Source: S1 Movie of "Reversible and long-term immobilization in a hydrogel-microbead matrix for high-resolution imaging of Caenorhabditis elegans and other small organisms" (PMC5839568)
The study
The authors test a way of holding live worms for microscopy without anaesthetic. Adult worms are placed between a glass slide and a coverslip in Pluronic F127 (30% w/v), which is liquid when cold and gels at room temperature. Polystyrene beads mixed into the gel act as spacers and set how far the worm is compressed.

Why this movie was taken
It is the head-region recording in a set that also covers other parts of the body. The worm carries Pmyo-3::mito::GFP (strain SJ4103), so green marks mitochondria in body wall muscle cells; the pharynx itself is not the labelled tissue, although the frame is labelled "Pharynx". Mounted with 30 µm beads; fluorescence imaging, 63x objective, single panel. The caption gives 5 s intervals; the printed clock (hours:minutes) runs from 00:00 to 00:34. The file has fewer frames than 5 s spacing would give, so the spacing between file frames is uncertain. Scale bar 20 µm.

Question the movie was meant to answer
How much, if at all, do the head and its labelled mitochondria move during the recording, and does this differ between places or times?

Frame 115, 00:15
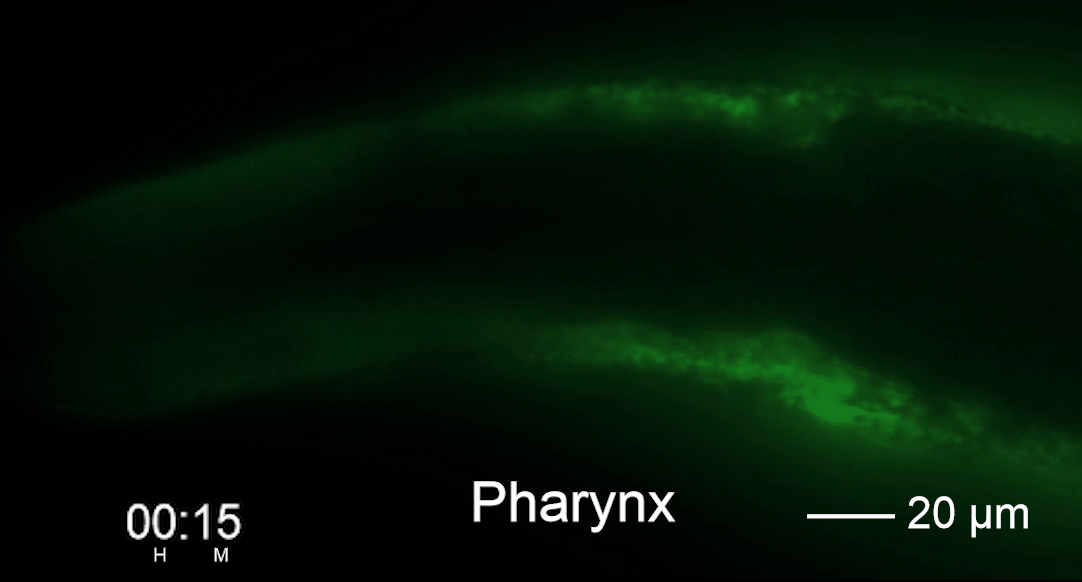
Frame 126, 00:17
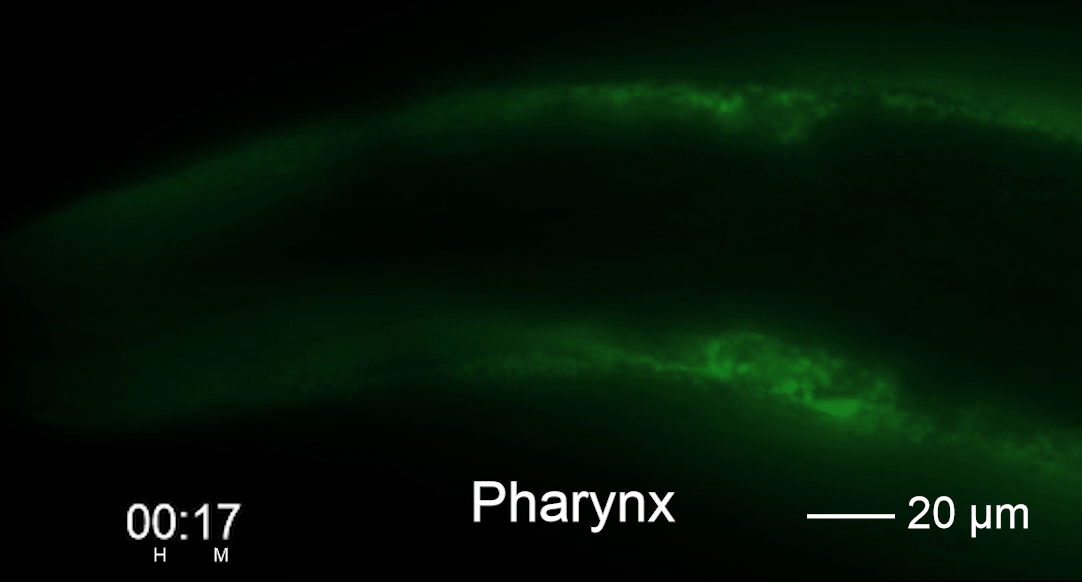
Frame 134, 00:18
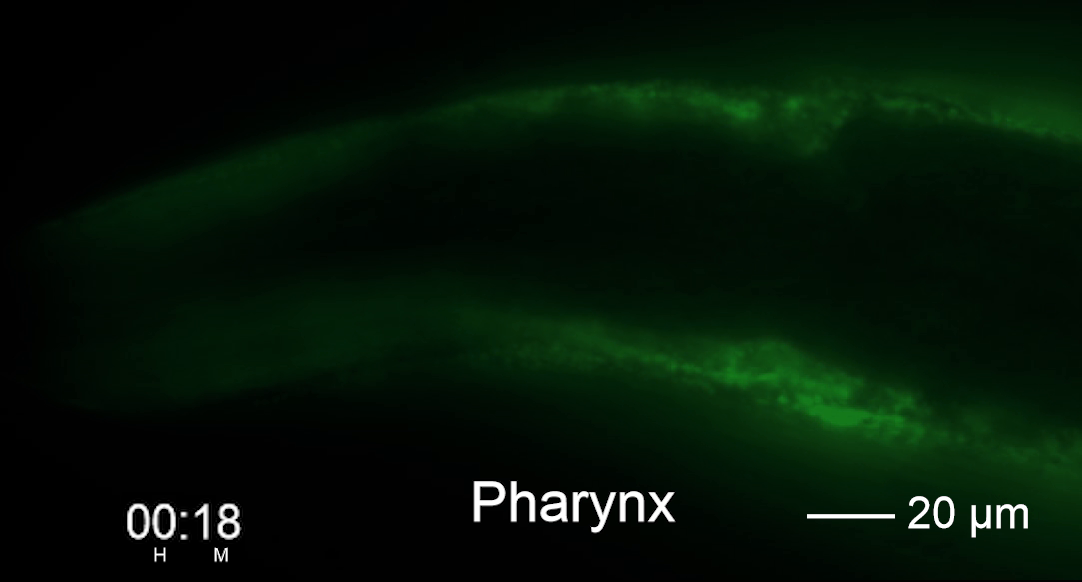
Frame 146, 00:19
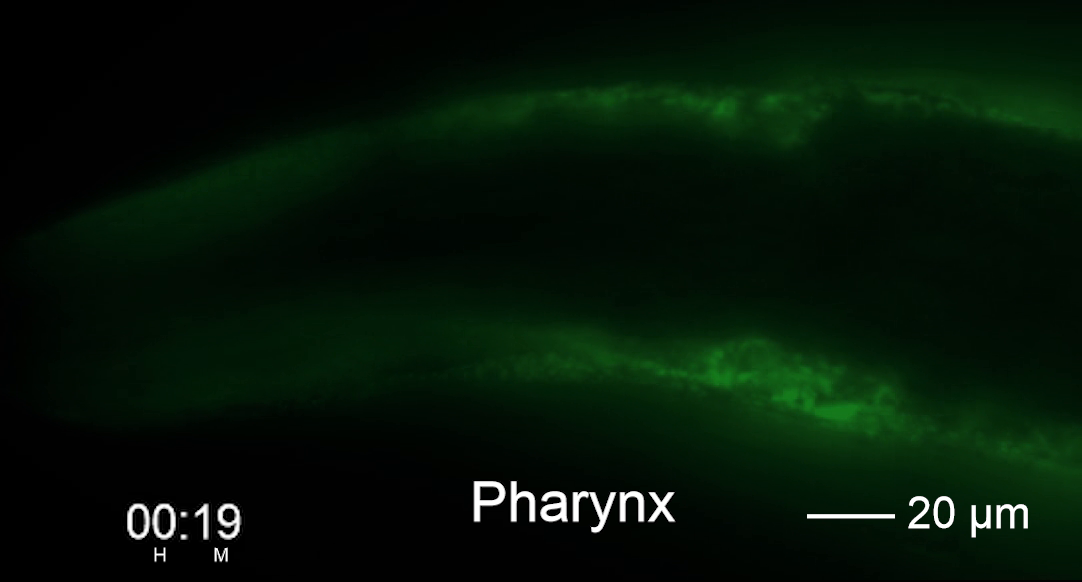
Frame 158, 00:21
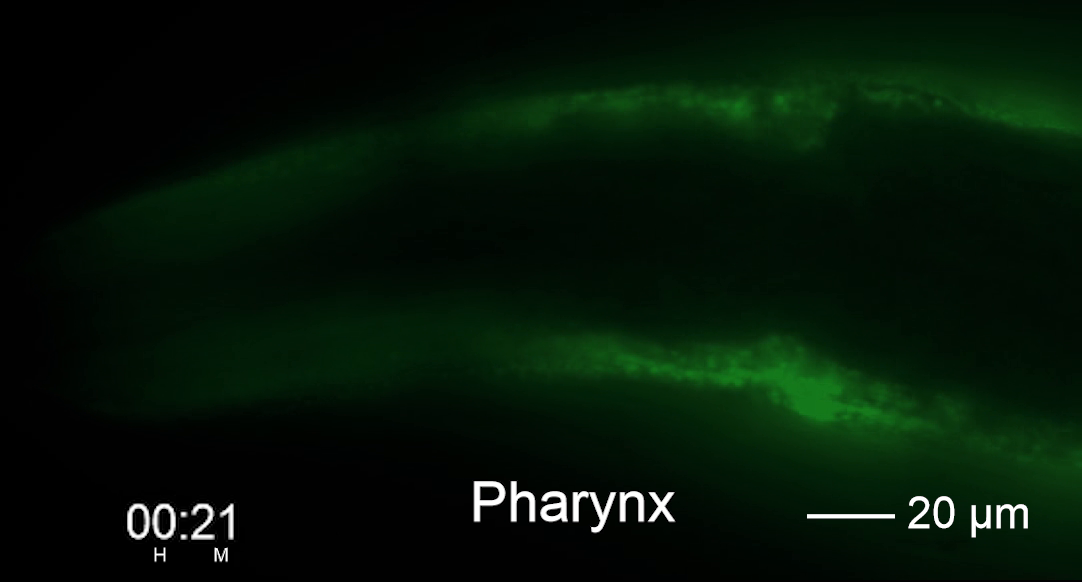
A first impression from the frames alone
The head tip moves in a sawtooth: slow withdrawal, then a one-frame forward dart that grows larger late in the recording. Seen in the stepwise notes: once the tip is visible, it retreats over tens of seconds to two minutes and then darts forward within one frame. Darts are about 3-6 µm at 00:15-00:25 and up to 9-10 µm at 00:28-00:34. The sparse contact sheets confirm net withdrawal but skip most darts. Established: muscle shortens actively and re-extends passively, and the defecation programme contracts posterior and then anterior body muscle about once a minute in fed worms. Inference: three drivers could give this pattern: anterior tension that builds and releases, a posterior contraction pushing fluid and tissue forward, or stick-slip in a yield-stress gel. The larger late darts could mean the gel has yielded around the head, or that the worm has become more active. The tip was at or beyond the field edge before about 00:14, so when the sawtooth began is unknown.

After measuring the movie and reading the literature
Gel-held worm's nose repeatedly pops forward
In the second half of this recording of one worm held in gel, the nose pops forward by about 4 to 10 micrometres 16 times while the front of the head lengthens, and mostly pulls back within a few frames; what drives it was not tested.

What drives this movement cannot be settled here. The movie has no muscle activity signal, no paralysed worm and no marker in the gel, and it is the only one of three that shows a nose. What follows concerns one worm.

The nose does dart forward. Tracking its leading edge finds 16 events between frames 139 and 252, of 3.6 to 10.5 um at the upper lip, 10 of them a single step. Upper and lower lips advance together (r=0.93). Two measures that ignore the edge agree in 16 of 16: the upper front muscle band lengthens and dims.

The first reader's sawtooth needs two corrections. The return is quick, then slow: at least half of the dart is undone in two frames in 12 of 15 events, and a slow pull-back just beforehand is present in only 10 of 16. And the start can be dated without seeing the nose. Band lengthening shows no large pulse from frame 28 to 110, although a planted one of usual size was found in 13 of 14 trials; small ones could be missed. Pulses resume from about frame 115-120, after a rapid shortening of the same band. Darts are larger late at the upper lip but not clearly in two other measures.

At each dart the front of the head lengthens. The front of the upper band goes forward in 16 of 16 while its middle goes backward in 13 of 16, and the lower band lengthens in 14 of 16. That fits live head muscle that shortens, holds and lets go, which is inference. Three results count against it. One dart (252) looks like the whole head sliding, tissue further back moves in 9 of 16, and sharpness jumps in 8 of 16 suggest that tilt or focus contributes.

The defecation link is weak. Late darts are about 59 s apart by the printed clock, near the published 50-60 s, but about 37 s by the caption, and neither spectral test is significant. Slip in the gel opposes the direction of net pull but is not excluded.

The paper already reports that the front 50 um still wiggles, that gel-held worms move mainly forward and backward, and how often. The pulse shape, the quiet window and the local lengthening were not found there. The mid-body movie is still; the movie behind the head shows four irregular brief pulses. This is a closer look at known residual motion, and a caution that early stillness may not last.

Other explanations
1) Defecation programme (about 17%). For: late spacing of about 59 s by the clock is near the published 50-60 s and 50 s; backward motion halfway along the upper band in 13 of 16 darts could be a neck contraction. Against: 0 of 2 spectral tests significant; CV 0.39; about 37 s by the caption interval; 0 large pulses in frames 28-110; published aBoc contraction lasts about 1.7 s with a few seconds of relaxation. Untested: no intestine or tail in view, and sampling is too slow to see the steps.
2) Stick-slip or yield in the gel (about 12%). For: one-step jumps in 10 of 16, larger late upper-lip darts, one block-like dart (252). Against: the fast step opposes the net withdrawal; recovery is front-loaded in 12 of 15; opposite motion within the upper band in most darts. Untested: beads and gel cannot be seen.
3) Bending, roll or tilt out of the plane (about 8% as the main cause). For: upper-band sharpness jumps in 8 of 16 and the two sides stretch unequally. Against: both lips advance together (r=0.93).
4) Pressure from contraction further back (about 5%). For: small shortening of the upper band between x=600 and 980 at the median. Against: not shown by the lower band; body behind out of view.
5) Measurement artefact (about 3%). Against: tip edge, band strain and brightness agree in 16 of 16; planted stretches recovered; printed text fixed.
Blue-light avoidance, named in the paper, could trigger any live-movement reading; untested.

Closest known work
Nearest: PMC5839568 (source, passages opened). Same movie; residual head wiggling and forward-backward motion already reported. Left as new, in one worm: the pulse shape, the quiet window, and the front of the head lengthening at each dart.
PMC4657007 (passages opened): 50-60 s defecation cycle coupled to backward then forward locomotion in freely behaving animals. Similar period to the late darts only; here no significant rhythm.
PMC10349088 (passages opened): aBoc every 50 s, fast phase is a backward displacement of the pharynx; here the nose's fast phase is forward.
PMC6811592 (passages opened): active head-to-tail muscle waves at about 0.1 Hz in the same gel; no nose darts in the passages read.
PMC8560089 (abstract only): bending and unbending unequal in duration during locomotion; different time scale.

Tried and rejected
Cumulative phase correlation was unreliable for long-term drift. Spectral rhythm tests came out negative. Steady growth of darts held in 1 of 3 measures. My earlier statement that tissue further back hardly moves came from medians and was withdrawn: it moved over 5 px in 9 of 16 darts. Early events at frames 12-27 are low in contrast and look small by eye, so they are not counted as darts. Three of seven S3 pulses picked by eye near 164, 189 and 220 did not pass the strict there-and-back test. Searches for gel-mounted head darts, light-induced shortening and nose withdrawal found no matching report.

